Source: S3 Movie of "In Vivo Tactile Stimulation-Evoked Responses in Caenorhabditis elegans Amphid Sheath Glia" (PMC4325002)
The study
The authors press the nose tip of live day 2 adult worms with a glass probe about 5 µm wide. Using patch-clamp recording and calcium imaging, they study the AMsh glial cell and ASH, a sensory neuron of the same amphid organ that detects noxious stimuli, including nose touch.

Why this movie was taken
It films ASH with no drug mentioned; a companion movie uses 200 µM amiloride, a sodium channel blocker. The calcium sensor GCaMP5.0 (brighter when calcium rises) is expressed from the sra-6 promoter, which the paper says also labels the ASI neuron. A calcium-insensitive red reference protein was co-expressed; the single greyscale panel is probably the GCaMP channel alone, but this is not stated. 60x objective. Printed label: "ASH, 20 µm nose touch". Stimulus: 20 µm displacements at 2 Hz for 5 s; its start within the film, the frame interval and the scale are not given.

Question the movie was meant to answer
Does calcium in the ASH neuron change around nose touch, and if so, where and when?

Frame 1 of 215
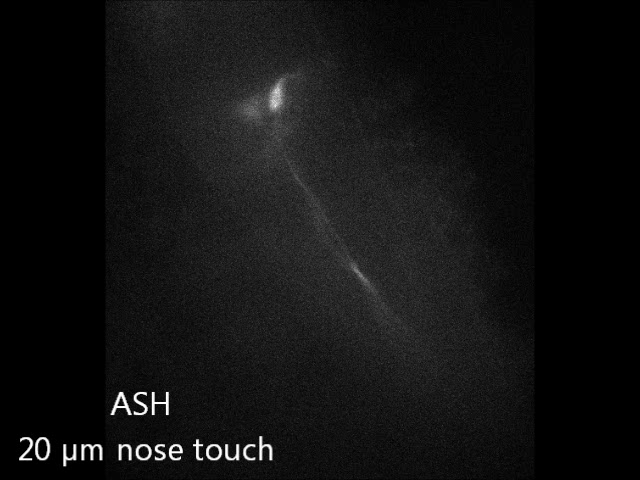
The cell being filmed is ASH, a nociceptive neuron of the amphid, the paired sense organ in the worm's head. ASH sends a long dendrite forward to the nose tip, where its ciliated ending sits in a channel formed partly by the AMsh glial cell, and an axon into the nerve ring, where it drives backing-up circuits. From other work, pressing the nose opens mechanically gated channels in ASH, largely sodium-permeable DEG/ENaC channels; the resulting depolarization lets calcium in through voltage-gated channels. GCaMP should report that calcium rise, and the 2 Hz presses test whether and where it occurs.

ASH is probably near rest here, although one frame cannot establish baseline calcium and the touch onset is unknown. A compact bright body with a short curved process is probably a soma with its axon leaving toward the nerve ring. A dimmer, blurred body beside it may be a second sra-6-expressing cell such as ASI, so I cannot yet say which is ASH. The faint, long process is most likely the dendrite, or bundled dendrites, fading toward the presumed nose end. Its brighter middle stretch could reflect focus, thickness or overlapping dendrites as easily as local calcium.

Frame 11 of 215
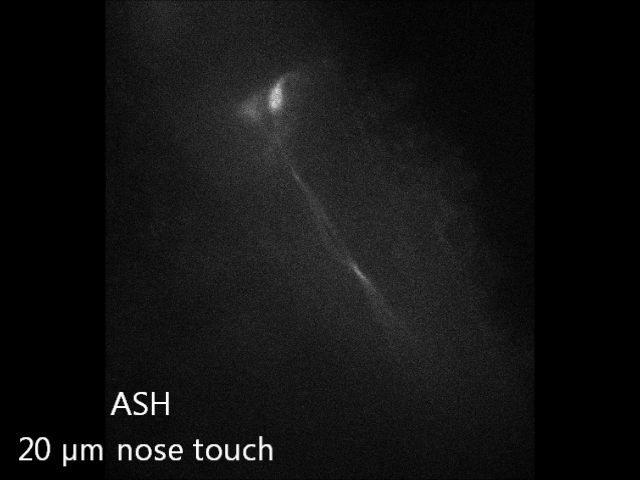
ASH shows no calcium response over this stretch. The bright soma holds its GCaMP signal within about 2%, and its presumed axon and the dimmer neighbouring cell are as steady, so voltage-gated calcium entry has probably not been strongly engaged. That fits a neuron still awaiting touch, though with the onset unmarked I cannot exclude presses too weak in effect to raise somatic calcium.

The dendrite keeps its course and the soma its place, so nothing yet suggests that the nose is being pushed. Small differences in how crisp the faint process looks stay within image grain. The bright middle stretch persists at the same place and strength, which makes a brief local calcium transient there unlikely and favours a fixed feature, such as a well-focused segment or overlapping dendrites. The soma is bright but not saturated, so a rise would be visible. These frames serve as a baseline.

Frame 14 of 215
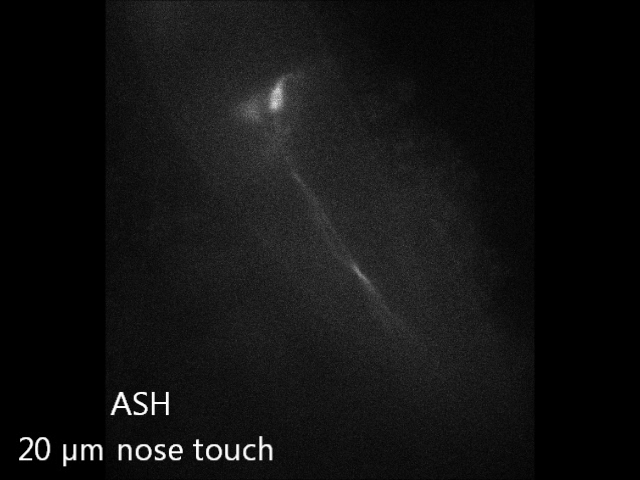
ASH still shows no calcium rise and has not visibly been moved. The soma keeps its GCaMP signal within a few per cent, as do its presumed axon and the dimmer neighbour, so calcium is probably still at rest.

The dendrite can be followed to about the same distance toward the nose, and the cell bodies, the bright dendritic stretch and the flank of the head keep their places. The small differences in tissue texture are those of fresh image grain in a new camera exposure, so they are no sign of the probe pushing on the nose or of the head muscles contracting. With neither movement nor a signal change, the stimulus has probably not started.

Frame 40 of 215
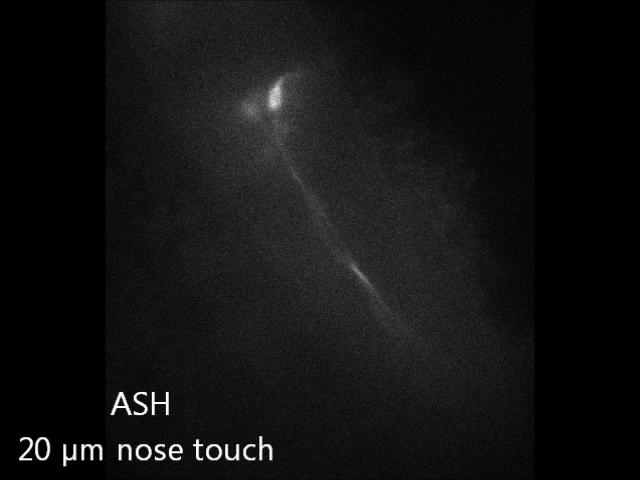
ASH begins to respond at the very end of this stretch. Its soma holds its GCaMP signal within about 1% of rest up to frame 36, then gains about 10% in the last image, ten times the scatter of the resting images. The presumed axon brightens with it. A small rise across the soma and axon fits the first calcium entry through voltage-gated channels. The dendrite's gain is within its noise, so I cannot yet say whether calcium rises there too or first.

The two cell bodies also shift slightly backward, away from the nose, in this same image, by only a small fraction of a soma's length. This is the first displacement of the film and could be the first press reaching the head tissue, or the worm's own muscles pulling back; the probe is unseen. The soma's whole light increases, not only its sharpness, so the shift alone is a poor explanation. The bright dendritic stretch holds its place and roughly its strength.

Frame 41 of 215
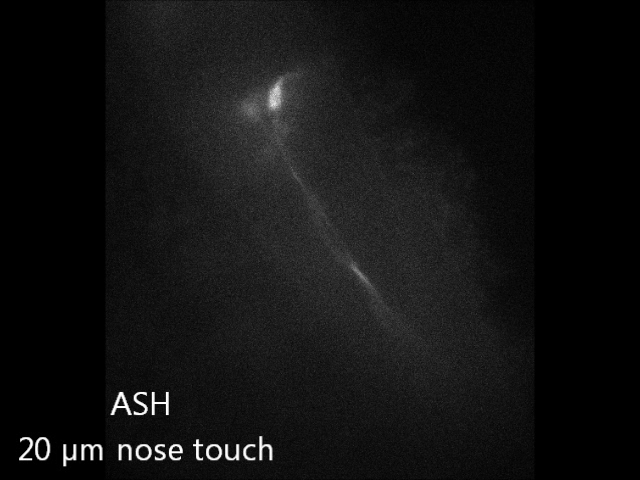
ASH cannot be seen to change over this step, because the film is still showing the same camera image: each exposure is held for four or five frames. The soma therefore keeps the slightly raised GCaMP signal of frame 40, about 10% above rest, and the presumed axon, dendrite and dimmer neighbour are identical.

The match says nothing about whether calcium is still entering or whether the nose is being pressed at this moment, and it is no measure of flicker. The resting images before it provide that measure, and the soma already stands above them. ASH is probably at the start of a calcium rise, which the next new image should confirm or refute.

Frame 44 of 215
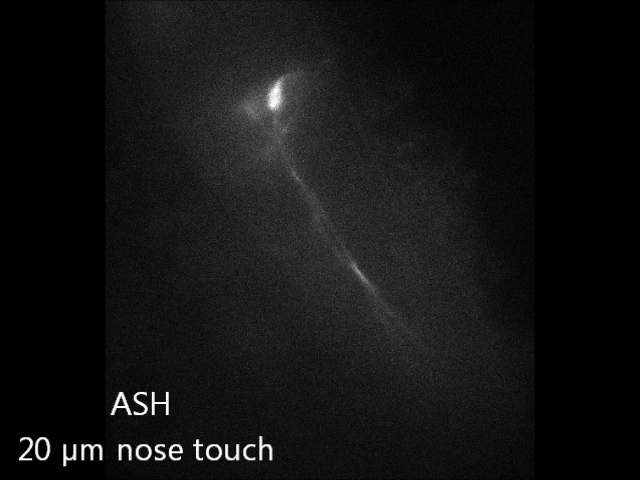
ASH is now responding strongly: calcium rises in its soma and along its visible dendrite. The soma's GCaMP signal jumps from about 10% to about 43% above rest between one camera image and the next. The presumed axon and the dendrites brighten too, most just in front of the soma, by about half, and less in the bright stretch and toward the nose, by some 15 to 20%. A rise in the whole cell fits depolarization spreading from the ciliated ending and opening voltage-gated calcium channels. It is too fast for these images to resolve a travelling front or say where it began.

The soma barely moves in this step, and the light summed over the soma and its surroundings rises by a similar fraction, so refocusing is unlikely to be the cause. The two fine dendritic strands, probably two sra-6-expressing dendrites running together, are easier to see as they brighten. The neighbouring cell gains only about what scattered light from the bright soma would add, which supports the bright soma as ASH and the neighbour as ASI, provisionally.

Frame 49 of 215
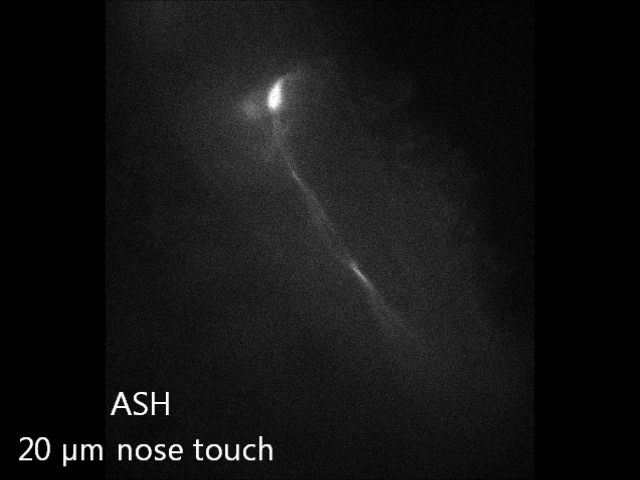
ASH's soma is still filling with calcium, but more slowly. Its GCaMP signal climbs from about 43% to about 53% above rest in the new image at frame 49; the apparent hold before it is the same image repeated. Continued calcium entry through voltage-gated channels, perhaps over several presses, would give such a slowing climb as entry approaches balance with clearance. Part of the soma's core now reaches the limit of the display, so the true rise may be larger.

The dendrites stay raised by up to half just in front of the soma, and the bright stretch gains slightly more, to about a fifth above rest. The soma and the dendrites hardly move in this step, so a change of focus is not needed to explain the gain. The neighbouring cell does not rise further, so the increase belongs to ASH.

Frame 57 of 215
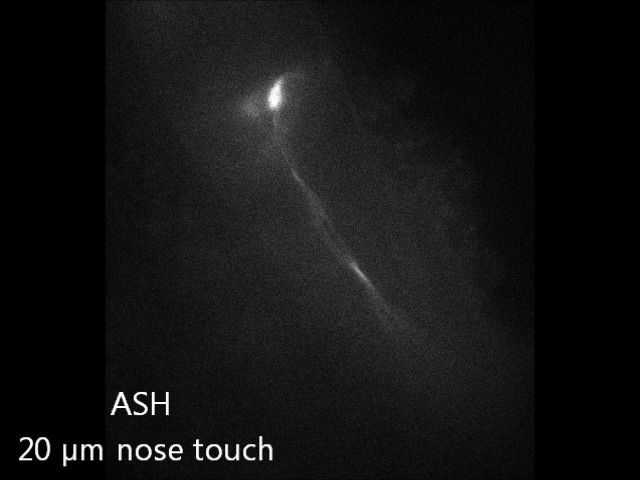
ASH reaches its calcium peak here and starts to come down. The soma's GCaMP signal stays about 53% above rest at frame 53 and eases to about 48% by frame 57, so entry and clearance were briefly in balance and clearance now probably wins. About a sixth of the soma is at the display limit, which flattens the peak. Slow calcium clearance and slow GCaMP decay could merge separate presses into this one rounded maximum.

The dendrites peak at about the same time: the stretch just in front of the soma reaches about two thirds above rest at frame 53, and the bright stretch stays at 25 to 30% above. At frame 57 the cell bodies and the bright stretch move together a little further away from the nose. That fits a press pushing the head tissue back, or a muscle contraction; it is a common shift rather than a bending of the dendrites, and no 2 Hz rhythm can be read from so few images.

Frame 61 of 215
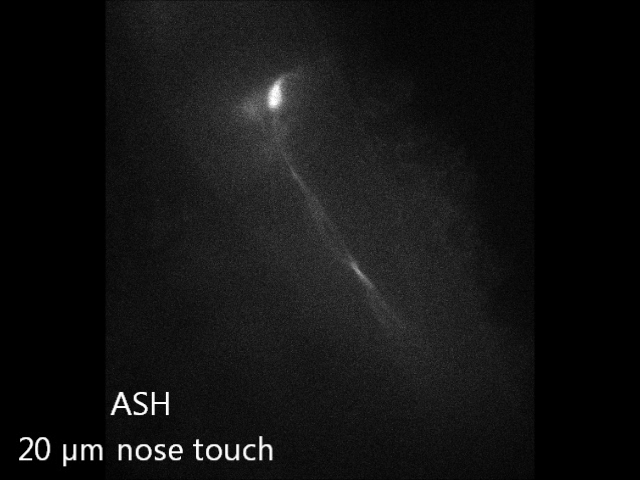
ASH's calcium has begun a slow fall: the soma's GCaMP signal eases from about 48% to about 44% above rest, and less of its core is at the display limit. Calcium pumps and exchangers are probably now removing calcium faster than it enters, though GCaMP's own slow unbinding would lag behind them. The dendrites remain raised, by about a quarter in the bright stretch.

The head stays where the small backward shift left it, with no further displacement of the soma or dendrites clear of image grain, so no separate press or release can be picked out here.

The bright dendritic stretch is explained by anatomy. Two faint strands diverge on its nose side, having converged from its soma side, so it is probably where two sra-6-expressing dendrites overlap or cross, rather than a local calcium hotspot.

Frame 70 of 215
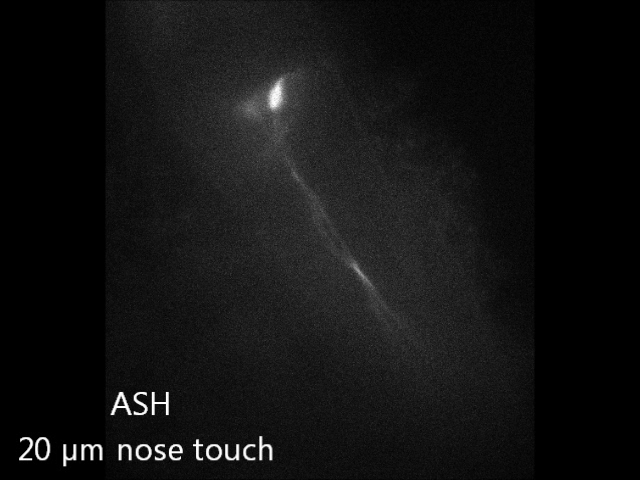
ASH keeps its calcium well above rest while it slowly declines: the soma's GCaMP signal eases from about 44% to about 41% above its starting level, and fewer points of its core are at the display limit. The dendrites are still raised too, by about a quarter in the bright stretch. A rise that lasts long after it began, then fades gently, is what slow clearance and slow GCaMP decay would produce; some continued entry is also possible.

The dendrites hold their course. Their two strands look more or less separate from image to image, but the line of the process does not bend measurably between the soma and the bright stretch, so there is no sign here that the nose is being pushed far enough to slacken them. The bright stretch keeps its place, further supporting overlapping dendrites over a calcium hotspot.

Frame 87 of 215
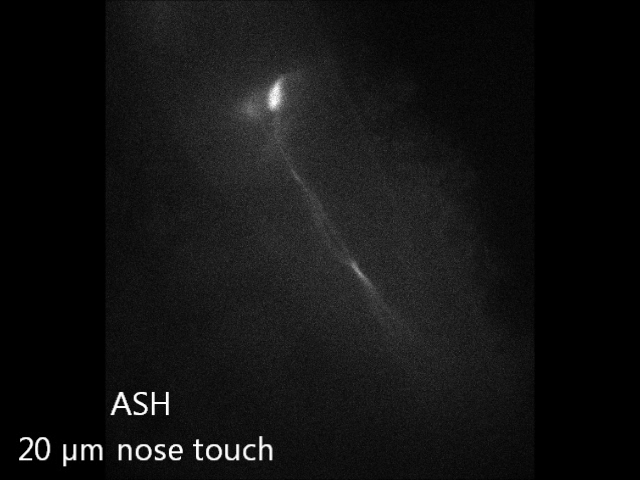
ASH's calcium keeps falling slowly. The soma's GCaMP signal drops from about 41% to about 33% above rest in small, nearly steady steps, and the presumed axon and the dendrites fade with it, the bright stretch to about a fifth above rest. A joint fade of soma, axon and dendrite fits calcium being cleared throughout the cell after the response, as calcium pumps and exchangers would do it.

The fall is not explained by bleaching, because the tissue around the neuron and the neighbouring cell do not dim with it. Nor is it a movement effect: the soma and dendrites keep their positions and course to within a small fraction of a soma width, and the two strands only look more or less distinct with image grain. No new calcium step appears, so any presses still being delivered no longer outweigh clearance.

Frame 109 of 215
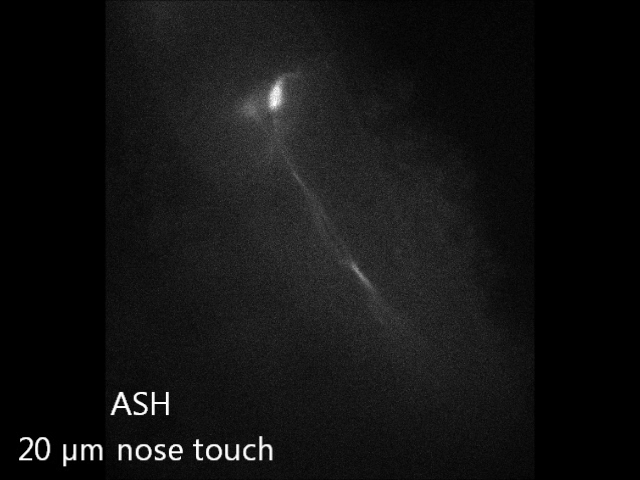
ASH continues its gradual return toward rest. The soma's GCaMP signal moves from about 33%, with a brief uptick to 36% within its scatter, to about 31% above the starting level. The bright dendritic stretch drops from about a fifth to little more than a tenth above rest. The fall is slow and smooth, with no step that would mark a fresh touch response.

The dendrites keep their course and the neighbouring cell stays dim, so touching has probably ended, although brief presses could fall between images. If so, what is being seen is clearance: calcium pumps and exchangers removing the load, with GCaMP's slow decay stretching it out. The dendrites lose a larger part of their gain than the soma does. That would fit thin processes clearing calcium faster than a cell body because of their larger surface for their volume, but the dendritic signal is weak, so this is a guess.

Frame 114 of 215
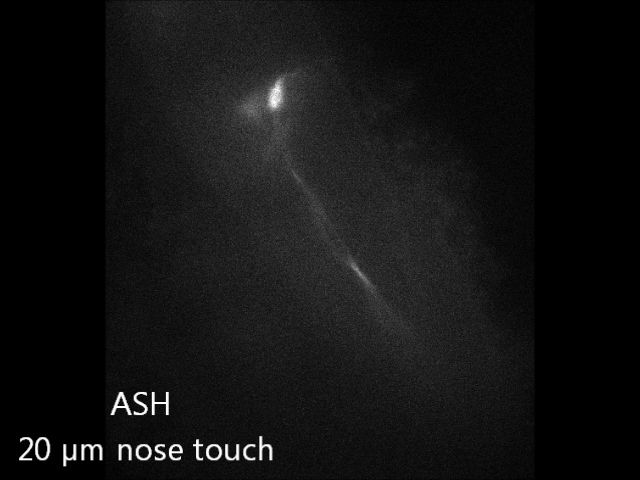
ASH is still in its slow decline, with no new calcium rise: the soma's GCaMP signal is about 30% above rest at the end, a point or so lower than before. Almost none of its core now reaches the display limit, so saturation no longer hides much.

The head does not move. The sudden change of texture within one frame, which then holds, is the arrival of a new camera image that the film repeats for several frames. The soma, the dendritic strands and the bright stretch are in the same places before and after it, and the differences are no larger than grain. There is therefore no sign of a press or a muscle twitch here, and one image step is too short to show much of so slow a clearance.

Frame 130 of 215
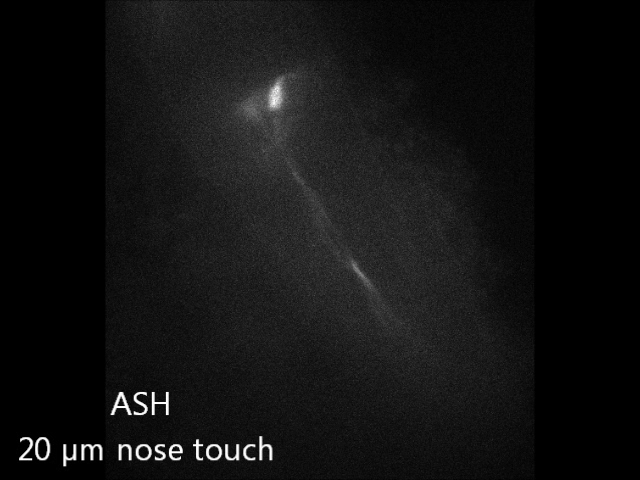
ASH loses more of its calcium signal over this interval: the soma falls from about 30% to about 20% above rest and has now given up more than half of its gain. The bright dendritic stretch is within about a tenth of its starting level. This is the expected course once entry has stopped, with calcium pumps and exchangers clearing the soma and GCaMP following slowly.

The dendrites stay on the same course and the soma in place, so the dimming is not produced by the cell sliding out of focus; the surrounding tissue and the neighbouring cell keep their brightness, which also argues against bleaching. The nose-side process is faint enough to fade and reappear with image grain, so its apparent changes carry no information about strain. No step in the signal suggests another touch response.

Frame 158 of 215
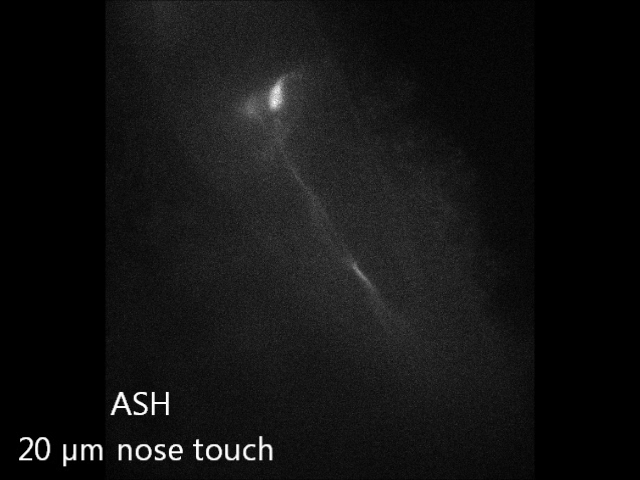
ASH's decline pauses: the soma's GCaMP signal drops slightly further, to about 16% above rest near frame 147, then edges back to about 19% by the end. It has lost most of its gain but has not returned to its starting level. A small continuing calcium entry, a slow release from internal stores or a slight change of focus could each hold it up; the step back is only a few per cent, so I would not call it a second response.

The bright dendritic stretch is nearly back at rest, about 4% above its start, and the neighbouring cell and presumed axon are steady. The dendrites keep their course and the soma its place, with no displacement beyond image grain, so nothing suggests that the nose is being pushed. A lasting somatic remnant beside nearly recovered dendrites fits slower clearance from the larger soma, though the dendritic signal is a coarse measure.

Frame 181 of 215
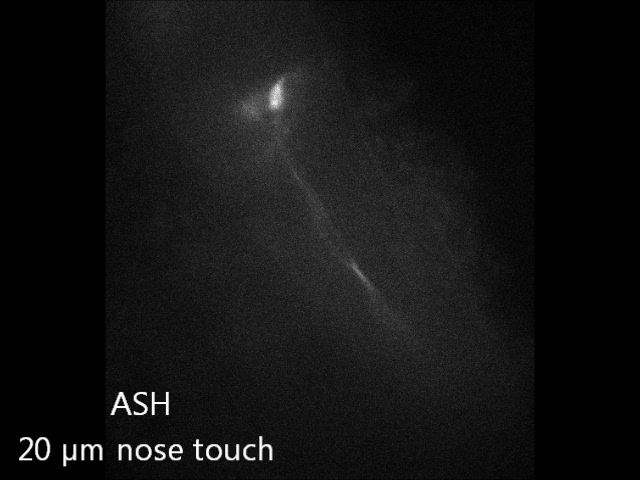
ASH resumes its return toward rest. The soma's GCaMP signal stays near 19% above its starting level until about frame 168, then drops to about 13% by the end, so the pause in the decline was temporary. Calcium pumps and exchangers are probably clearing the last of the load, with no sign of fresh entry.

The bright dendritic stretch, which sat close to rest, is now slightly dimmer than at the start. A little bleaching or loss of focus in the thin process could explain that, since calcium would not be expected to fall below rest. The surrounding tissue does not dim, which makes general bleaching a minor influence on the soma. The soma and dendrites keep their positions, and the slight differences in how the strands separate are within image grain, so no press is evident.

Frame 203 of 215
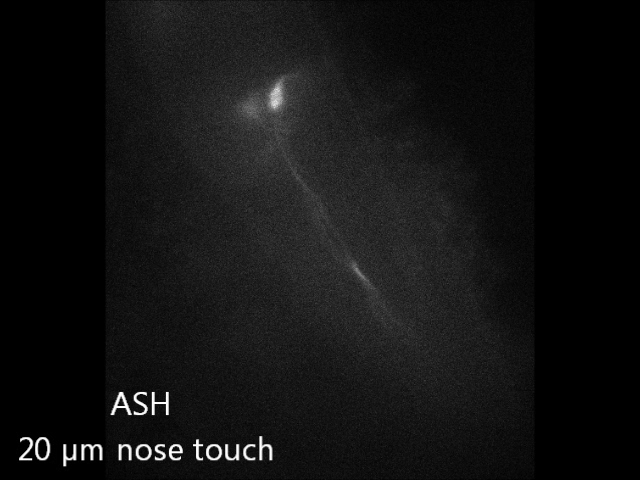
ASH comes close to its starting calcium level. The soma's GCaMP signal falls steadily from about 13% to about 4% above rest, and its core looks grey and grainy as it did at the start. This completes the slow recovery expected when pumps and exchangers clear calcium after a stimulus has ended, and it means the bright soma of the middle of the film was a response rather than the cell's resting state.

General bleaching is an unlikely cause of the fall, because the tissue around the neuron and the dim neighbouring cell keep their brightness. The bright dendritic stretch shows little change and sits slightly below its starting strength. The dendrites keep their course in front of the soma; their sharpening and blurring follow image grain, so neither movement nor a calcium wave is seen.

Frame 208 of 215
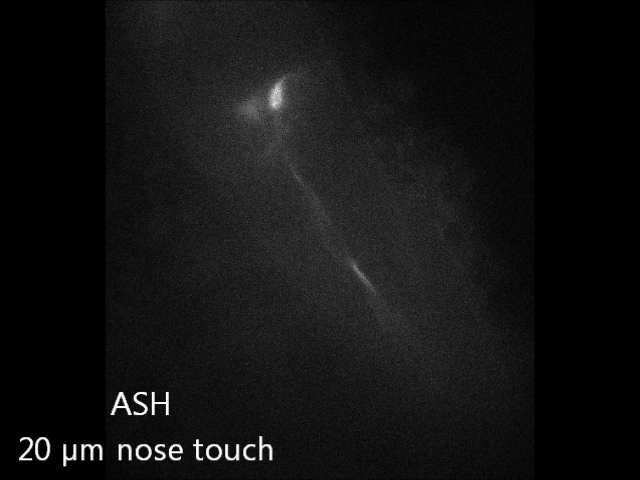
ASH has settled near rest: the soma's GCaMP signal stays about 4 to 5% above its starting level, with no rise and little further fall. The presumed axon, the dendrites and the neighbouring cell are as steady, so calcium entry and clearance are probably back at their resting balance.

The head does not move here. The abrupt change of texture in front of the soma comes with a new camera image that the film then repeats, and the soma, the strands and the bright stretch lie in the same places before and after it. It is therefore no evidence of a press, a release or a muscle twitch, and it does not bear on whether touching resumed. The slow decline of the earlier images has levelled off, which supports a single response that has now run its course.

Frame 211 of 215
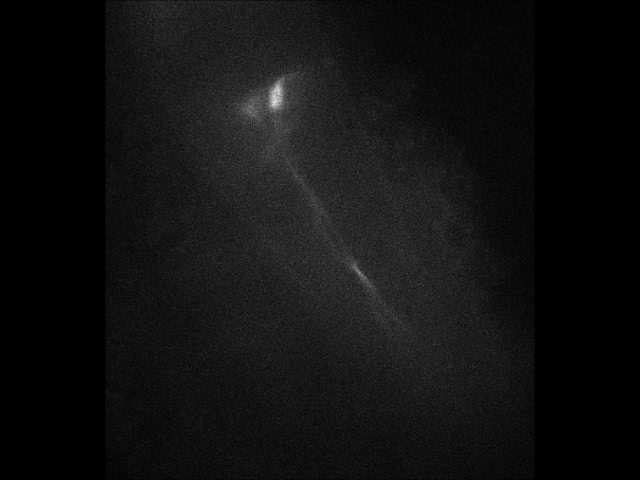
ASH stays at its resting calcium level to the end. The soma's GCaMP signal is unchanged at about 5% above its starting value, and the presumed axon, dendrites and neighbouring cell match the preceding image within grain. No new calcium entry appears.

Nothing moves measurably either. The last new image differs from the one before it no more than any two quiet images do, so the sharper dendrite and fuller soma are grain rather than a shift in depth. The printed label vanishes with this image, but the neuron carries straight on in place and brightness, so a cut to another scene is unlikely, and the label's loss does not mark the end of touch. The neuron ends close to where it began, as expected after a transient response has been cleared.

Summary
ASH is a nociceptor whose dendrite reaches the nose tip. From other work, pressing there opens mechanically gated DEG/ENaC channels, with DEG-1 a pore-forming subunit in ASH (PMC4281349), and the depolarization lets calcium in through voltage-gated channels. GCaMP reports that calcium.

ASH rests within about 1 to 2% through frame 36. Its soma then gains about 10% at frame 40, 43% at frame 44 and 53% at its peak, frames 49 to 53, and the presumed axon and dendrites brighten with it. The signal falls slowly: about 33% above rest at frame 87, 20% at frame 130, a pause near 16 to 20% until about frame 173, and 4 to 5% from frame 203. Readings of a soma simply bright at rest do not hold. The presumed ASI neighbour gains little beyond scattered light.

The cell bodies shift slightly backward, away from the nose, with the first rise at frame 40, and soma and dendrite shift together again near frame 57. The dendrites do not measurably bow at any time. Each camera image is held for four or five film frames, so abrupt one-frame changes later on are new images, not head movements.

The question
Answered for soma and visible dendrite. ASH calcium rises from frame 40, peaks at frames 49 to 53, loses half its gain by about frame 117 and is close to rest by the end. No travelling front or local hotspot appears; the fixed bright stretch is probably where two dendrites overlap.

The link to touch is inferred, since onset is unmarked and the probe unseen. It is supported by the backward shift at the start, and by the companion film with amiloride, where the head is displaced but no comparable rise follows in ASH. That is one different worm. Clipping of the soma's core makes the peak an underestimate, and the reference channel is missing. Bleaching is a poor explanation for the fall, because the neighbour and tissue do not dim.

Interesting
1. The ASH signal takes far longer to fall than to rise. It peaks within three or four images of its start but needs about fifteen more to lose half. Slow clearance, continued entry or slow GCaMP decay could cause this. Confident of the shape, unsure of the cause. Test: compare single presses with trains, using a time-stamped stimulus and a faster sensor.

2. The neighbouring cell, probably ASI, does not clearly brighten when ASH does. Touch sensitivity may be cell-specific, but the neighbour is dim and lies in ASH's glow. Low to moderate confidence. Test: image each neuron with cell-specific promoters in volumes, and repeat in animals lacking ASH or its mechanosensitive channels.

3. The somatic decline pauses before finishing, while the bright dendritic stretch is already nearly back at rest. Calcium may clear more slowly from the soma, or stores may release a little late; ASH nose-touch avoidance does involve the IP3 receptor (PMC2729924). The pause is small and its meaning a guess. Test: repeat in many worms with the red reference and in itr-1 mutants.

